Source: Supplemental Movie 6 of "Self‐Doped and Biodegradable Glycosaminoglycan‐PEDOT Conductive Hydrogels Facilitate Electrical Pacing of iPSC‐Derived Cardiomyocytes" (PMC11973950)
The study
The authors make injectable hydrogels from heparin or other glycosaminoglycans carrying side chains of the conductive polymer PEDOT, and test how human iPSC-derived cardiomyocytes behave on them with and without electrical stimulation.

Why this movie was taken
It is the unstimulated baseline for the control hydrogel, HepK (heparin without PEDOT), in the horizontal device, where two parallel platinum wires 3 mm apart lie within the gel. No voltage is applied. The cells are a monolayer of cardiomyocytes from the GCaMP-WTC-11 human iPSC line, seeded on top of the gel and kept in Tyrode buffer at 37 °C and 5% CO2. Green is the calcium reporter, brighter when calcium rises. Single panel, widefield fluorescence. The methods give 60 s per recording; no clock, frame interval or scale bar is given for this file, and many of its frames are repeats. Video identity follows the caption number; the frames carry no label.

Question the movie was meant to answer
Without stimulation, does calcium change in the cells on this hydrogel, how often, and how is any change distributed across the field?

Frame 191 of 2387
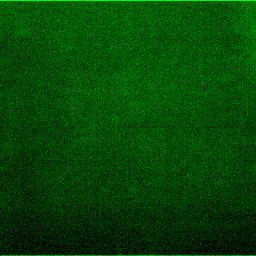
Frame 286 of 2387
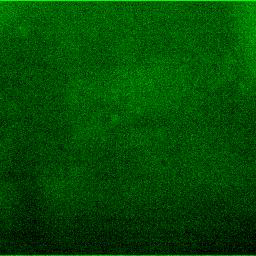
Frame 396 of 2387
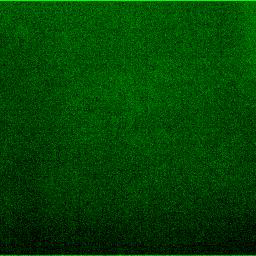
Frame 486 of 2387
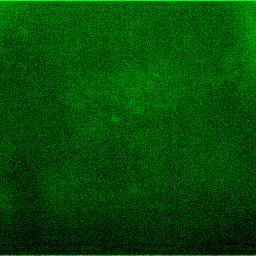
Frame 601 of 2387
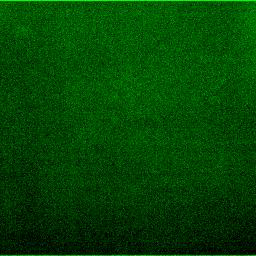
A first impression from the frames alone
Every spontaneous beat is a calcium doublet, although the same field paced gives single peaks. All 12 complete beats show GCaMP rising, falling to about half, rising again about 0.46 s later and only then clearing; the 13th is cut off as its second rise begins. The kymograph shows the paired bands at every beat. A paced recording of this field has one peak per beat, so the doublet belongs to how spontaneous beats are launched or repolarised and is not fixed in the cells or reporter. Candidates (inference) are paired action potentials from the pacemaker, an early afterdepolarisation on a long slow-rate action potential, a second store release, or a single re-entrant echo around an obstacle, perhaps outside the field. An early afterdepolarisation would fit established knowledge that slow rates prolong action potentials and favour them. The background does not predict doublets.

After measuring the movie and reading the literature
Unstimulated heart cells fire tightly coupled beat pairs
In one recording without stimulation, a sheet of human stem-cell heart cells on the control gel fired two full calcium beats 0.47 s apart in 12 of 12 complete events, about every 5 s, whereas the same field paced once a second gave single beats.

In this one recording, cardiomyocytes on the HepK control gel do not beat singly. About every 4.9 s the visible layer fires twice, in 12 of 12 complete events; a 13th is cut off as its signal turns up again. After the first calcium peak the signal falls to 0.45 of its height, rises again 0.471 s after the first rise (SD 0.005 s) and reaches 1.10 times the first peak. The averaged trough is present in all 255 scorable blocks, though stray light means that these are not independent cells. Timing is secure because the 1 Hz recording peaks exactly every 10 kept frames.

What causes the pair is untested: no voltage, slow pacing, drug or wider view is available. The artefact checks pass. Resting light is steady, consecutive kept frames differ and the cluster is unsaturated. The cell pattern does not shift at the trough, but that test is weak because it barely detects paced contraction either.

Two copies of the single transient from the same field when paced, 0.465 s apart, explain 99.6% of the signal; one stretched transient explains 78%. The first calcium rise thus ends on its normal course and a second full one is added. On average over the events both rises start at the top and reach the lower left later, with maps correlated at 0.86, or 0.74 without the top rows. The gradient is only partly planar, and the wider second spread may be partly timing error. Paced maps differ, which argues against camera row timing. I infer two propagated activations, the second premature and from the same side, most likely triggered or paired firing beyond the field. A field-wide early afterdepolarisation fits less well; one confined to the source, or a returning re-entrant wave, is not excluded.

The first reader's observation holds, and so does its point that the reporter is not to blame. Slow rate alone is not enough: another HepK sample beating nearly as slowly has 16 of 16 single peaks, in a different device. None of five other movies opened has doublets.

The paper's passages mention no paired beats. Figure 4 shows no traces, but its horizontal HepK baseline has a time-to-peak outlier near 690 ms; this movie gives 678 ms to the second peak and 212 ms to the first. Points are unlabelled and the raw F1/F0 is lower than those plotted, so the match is only likely.

Afterdepolarisations and irregular calcium that pacing corrects are known in iPSC cardiomyocytes, including controls. This is an unusually regular case of a known kind.

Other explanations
1. Re-entrant echo (also two activations), about 20%. For: fixed coupling, dispersed second spread, gaps in the layer. Against: second wave enters from the same side; exactly one echo in each of 12 events. A circuit outside the field returning by the same entry is not excluded.
2. Field-wide early afterdepolarisation on one long action potential, about 14%. For: slow rhythm; calcium does not return to rest between peaks. Against: the first transient falls at the paced rate until the second rise, the second is as large, and its latency map resembles the first. Slow rate alone is not sufficient: Movie 8 beats about every 3.8 s with 16 of 16 single peaks, but in another sample and device.
3. Second store release without an action potential, about 4%. Against: field-wide within about 50 ms, coupling SD 5 ms.
4. Hidden stray stimulation, about 3%. Against: intervals drift from 5.0 to 4.6 s; caption says none.
5. Contraction or focus artefact, under 3%. Against: dip in every scorable block; registration shift at most 0.08 px from the first peak to the second. That test is weak, because it showed no clear contraction in paced beats either while contrast was good.
6. Lamp flicker, repeated or spliced frames, under 1%.

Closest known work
Nearest: PMC3433449 (opened by passages): single control and CPVT iPSC cardiomyocytes; afterdepolarisations and a spontaneous burst in CPVT cells; abnormal calcium cycling in 8% of controls at baseline, removed completely by pacing. Same: abnormal spontaneous calcium rhythm that pacing removes. Left as new: a fixed pair in 12 of 12 events, seen across a layer, in one recording.
PMC5072719 (opened by passages): control iPSC cardiomyocytes beat irregularly; triggered activity marked during 0.5 Hz pacing. Differs: single cells, mutation and drug context.
PMC13149172 (opened by passages): mapped layers; early afterdepolarisations and re-entry in Fabry cells, regular wild type at 0.67 Hz.
PMC13744280 (opened by passages): software labelling multicomponent calcium transients in arrhythmic iPSC cardiomyocytes; warns that the label does not give the mechanism.
PMC7550597, PMC7773623 (opened by passages): automatic scoring of abnormal transients; 85-90% of control cells normal (PMC7773623).
PMC4637158 (abstract opening only): simulated ectopic beats from re-entry in fibrotic regions.
Ten title/abstract searches found no fixed 0.47 s pairing like this; they cannot exclude one.

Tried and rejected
Saturation as cause of the dip: cluster essentially unsaturated. Motion: no shift at the trough, but the test has no clear positive control. Camera row timing as cause of the top-first spread: paced maps lack it. One stretched transient: 78% against 99.6%. Slow rate alone: Movie 8 is single-peaked. Coupling set by the preceding pause: r = 0.17 over a narrow range, a weak test. Block-level doublet counts gave noise in some blocks (maximum 49 in the main movie, 26 in Movie 5, 110 in Movie 8), so medians (12 in the main movie, 0 in the others) and whole-field traces were used. Registration failed in late decay and is not used there.

